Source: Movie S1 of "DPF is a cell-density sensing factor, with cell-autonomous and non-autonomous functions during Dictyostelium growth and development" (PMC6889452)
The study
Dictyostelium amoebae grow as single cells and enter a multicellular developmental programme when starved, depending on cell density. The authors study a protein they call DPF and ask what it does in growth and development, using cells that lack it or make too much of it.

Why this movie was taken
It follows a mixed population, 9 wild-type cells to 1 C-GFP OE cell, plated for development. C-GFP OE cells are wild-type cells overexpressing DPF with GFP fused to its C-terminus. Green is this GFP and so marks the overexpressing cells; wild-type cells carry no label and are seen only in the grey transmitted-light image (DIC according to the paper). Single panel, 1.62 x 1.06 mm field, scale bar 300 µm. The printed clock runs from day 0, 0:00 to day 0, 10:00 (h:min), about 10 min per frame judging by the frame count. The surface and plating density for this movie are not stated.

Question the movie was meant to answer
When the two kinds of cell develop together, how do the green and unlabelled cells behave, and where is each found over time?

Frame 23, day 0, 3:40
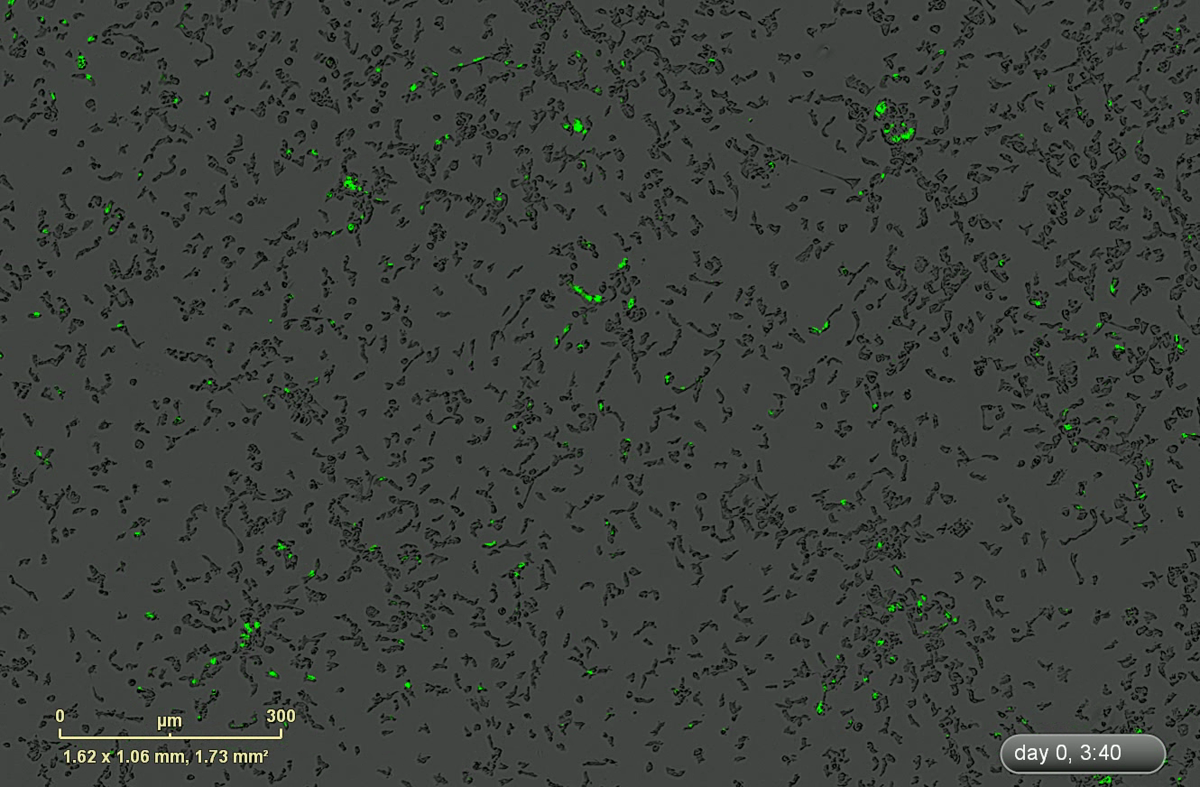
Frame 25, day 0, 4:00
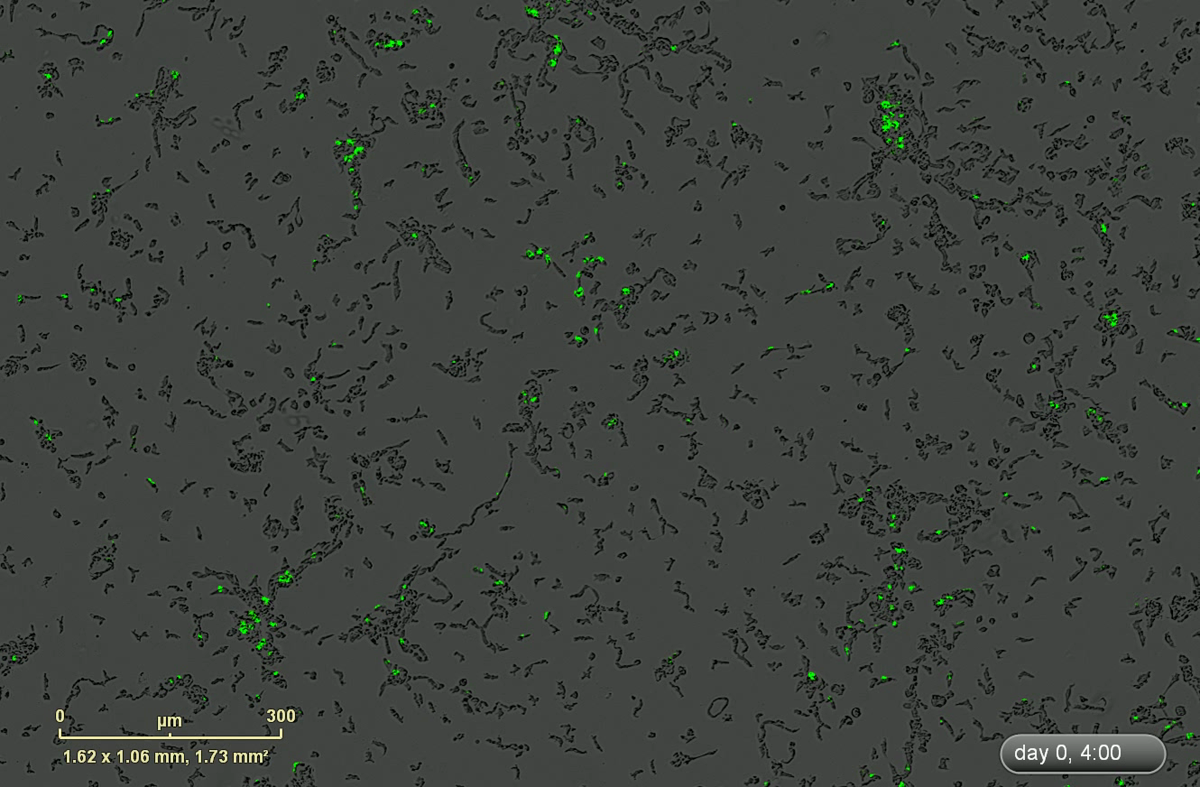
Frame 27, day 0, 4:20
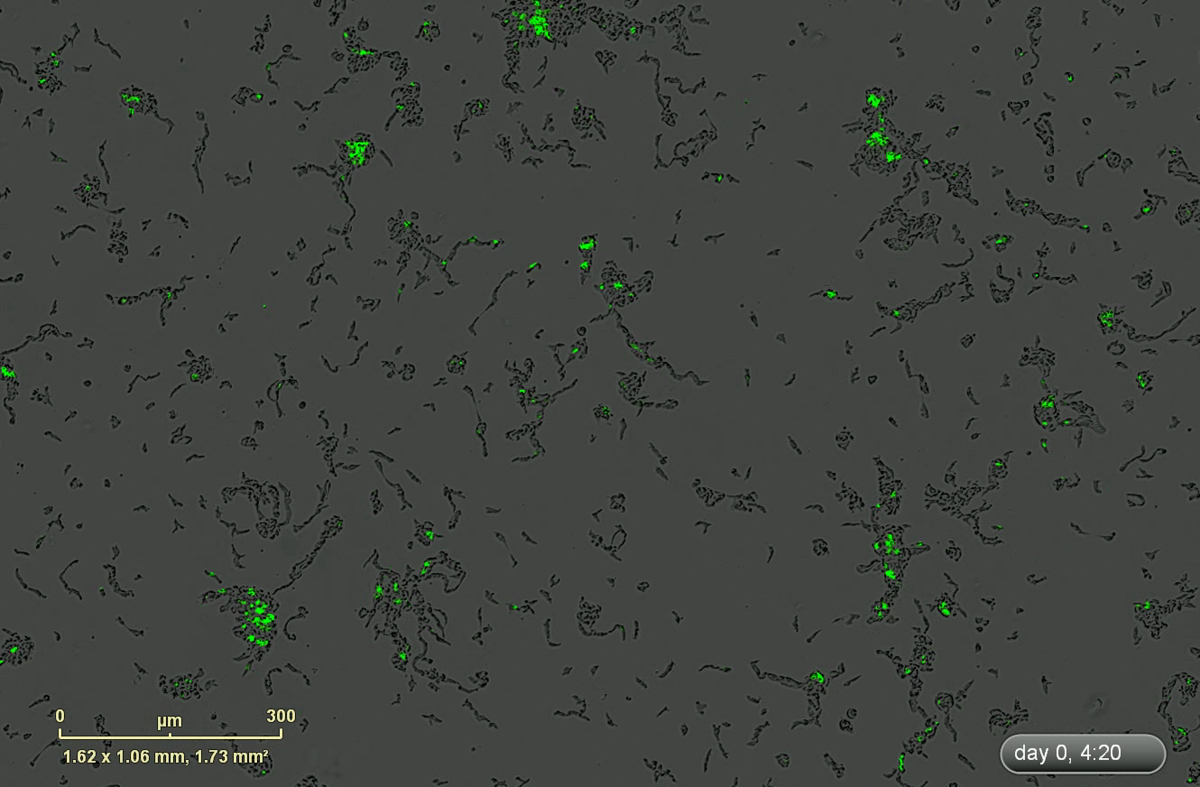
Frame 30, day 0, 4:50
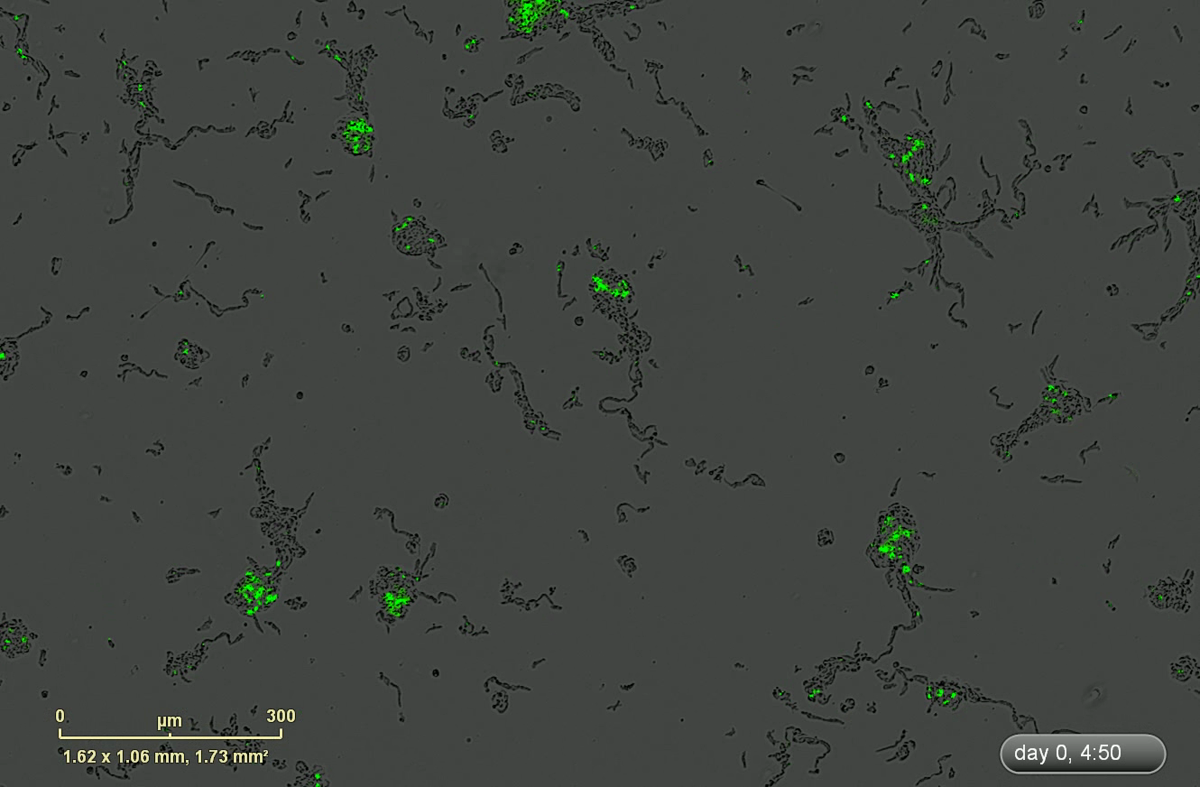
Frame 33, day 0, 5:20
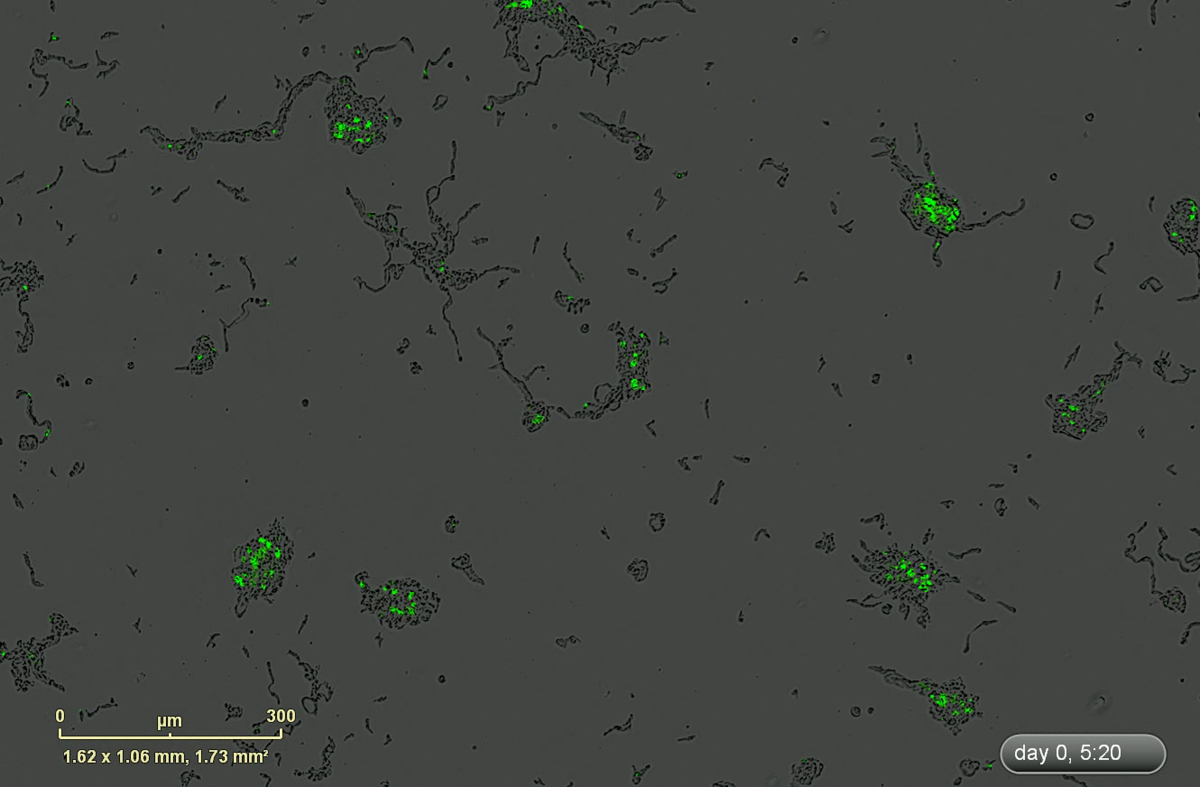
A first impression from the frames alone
DPF overexpressers occupy the heads of the first centres while wild-type cells form the tails. Seen: at 4:00-5:00 most of the compact heads are rich in GFP cells although these are a small minority, and the files feeding them are mostly unlabelled. This recurs in at least five separate groups, so one chance cluster cannot explain it. Established: centres form where cells first emit or relay cAMP, and the most adhesive cells can also take the core. Inference: excess DPF may make cells start or respond earlier, and wild-type cells then follow. Mostly wild-type groups also form, so DPF excess is not required. Some overexpressers began as neighbours, which could exaggerate the pattern.

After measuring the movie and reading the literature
DPF-rich cells gather at early aggregate centres
When a few amoebae making extra DPF are mixed with normal ones, the extra-DPF cells end up concentrated in the cores of most, but not all, early clumps, as the authors themselves report from this same movie.

What cannot be tested comes first: there is one movie, no GFP-only control at this stage, no cAMP signal, and cells cannot be followed singly at 10 min. So the pattern can be judged, but not its cause.

The pattern is there. Rare cells making extra DPF are over-represented in the heads of the first aggregates. At 4:30 the head was greener than the cells around it in 17 of 24 cases, and at 4:50 in 16 of 20. At 4:00, before much piling, heads held 15.2 green spots per 10,000 square pixels, streams 9.4 and small groups or single cells 6.6, in the same order at four detection thresholds. It is a bias and not a rule: at each time checked three or four heads held no green spot, one of them as large as a green-rich head, and in one of four frames the spread among heads was no more than chance. Later values are inflated because cells pile up.

Starting neighbours are not the main reason. Green cells were randomly placed up to 2:00. At about 2:50 to 3:20 they were modestly closer together than random labels on the same cells, 1.4 to 1.8 times at 20-40 micrometres. My first estimate was higher because one cell could give two spots. Removing the three strongest clusters leaves a clear signal at 2:50 but only a weak one by 3:20. Unlabelled cells did not measurably clump until about 4:00. The later sites were slightly green-rich from the start, 1.3 to 1.5 times.

Did these cells start the centres? That is not shown. Of seven green-rich centres traced back to 3:30, four were already green-rich and three were not, gaining green cells later; the central group lost its excess by 4:50. Earlier signalling fits the faster aggregation of overexpressers at low density, but receptor timing and chemotaxis did not differ between strains. Sticking of like to like, raised by the authors, fits the late gains. An effect of the tag or culture history remains possible.

None of this is a new finding. The abstract, results and Fig. 8b state that these cells preferentially localise at centres, and the 4.00 h panel is a crop of frame 25. The authors cite g-alpha-9-null cells as precedent. What is added is counts and a modest time course in one field.

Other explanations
(1) Adhesion or like-to-like contact puts green cells in the core: fits green strings at f19-23 and late gain in 3 of 7 centres; the authors raise homophilic contact. No test possible here. 0.3, compatible with the first. (2) Starting neighbours: pair statistics random at f1-13 (ratios 0.84-1.10), but sites slightly green-rich from frame 1 (1.3-1.5 times). A contributor; 0.1 as main cause. A label shuffle along real tracks was not possible. (3) Rounding, display threshold and piling: inflate later values; do not explain the f25 order at four thresholds or equal-size heads with and without green. 0.1. (4) GFP, selection or culture-history effect: not excluded, control absent. 0.15. (5) Cell density alone: for the pair clustering, controlled by placing labels only on observed cells.

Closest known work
PMC6889452 (opened, the source): same result, same movie, qualitative. It cites g-alpha-9-null cells defining centres in over 90% wild type (its ref. 21; original not opened, known only through): same kind of result, other gene. PMC6408547 (opened, passages): model where centres form in denser areas without special cells; here green cells cluster beyond what cell positions give. Left as new: only counts and a modest time course in one field. Other papers were seen as search openings only.

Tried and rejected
Green share by local density: agrees, but confounded by piling. Fixed sites: chosen afterwards, weak. Head size v green density: no relation (r -0.13 to 0.22). Unmerged-spot pair counts overstated clustering; replaced by a check. My earlier view that Fig. 8b 4.00 h might be a second view is withdrawn: same frame. Single-cell tracking not attempted.

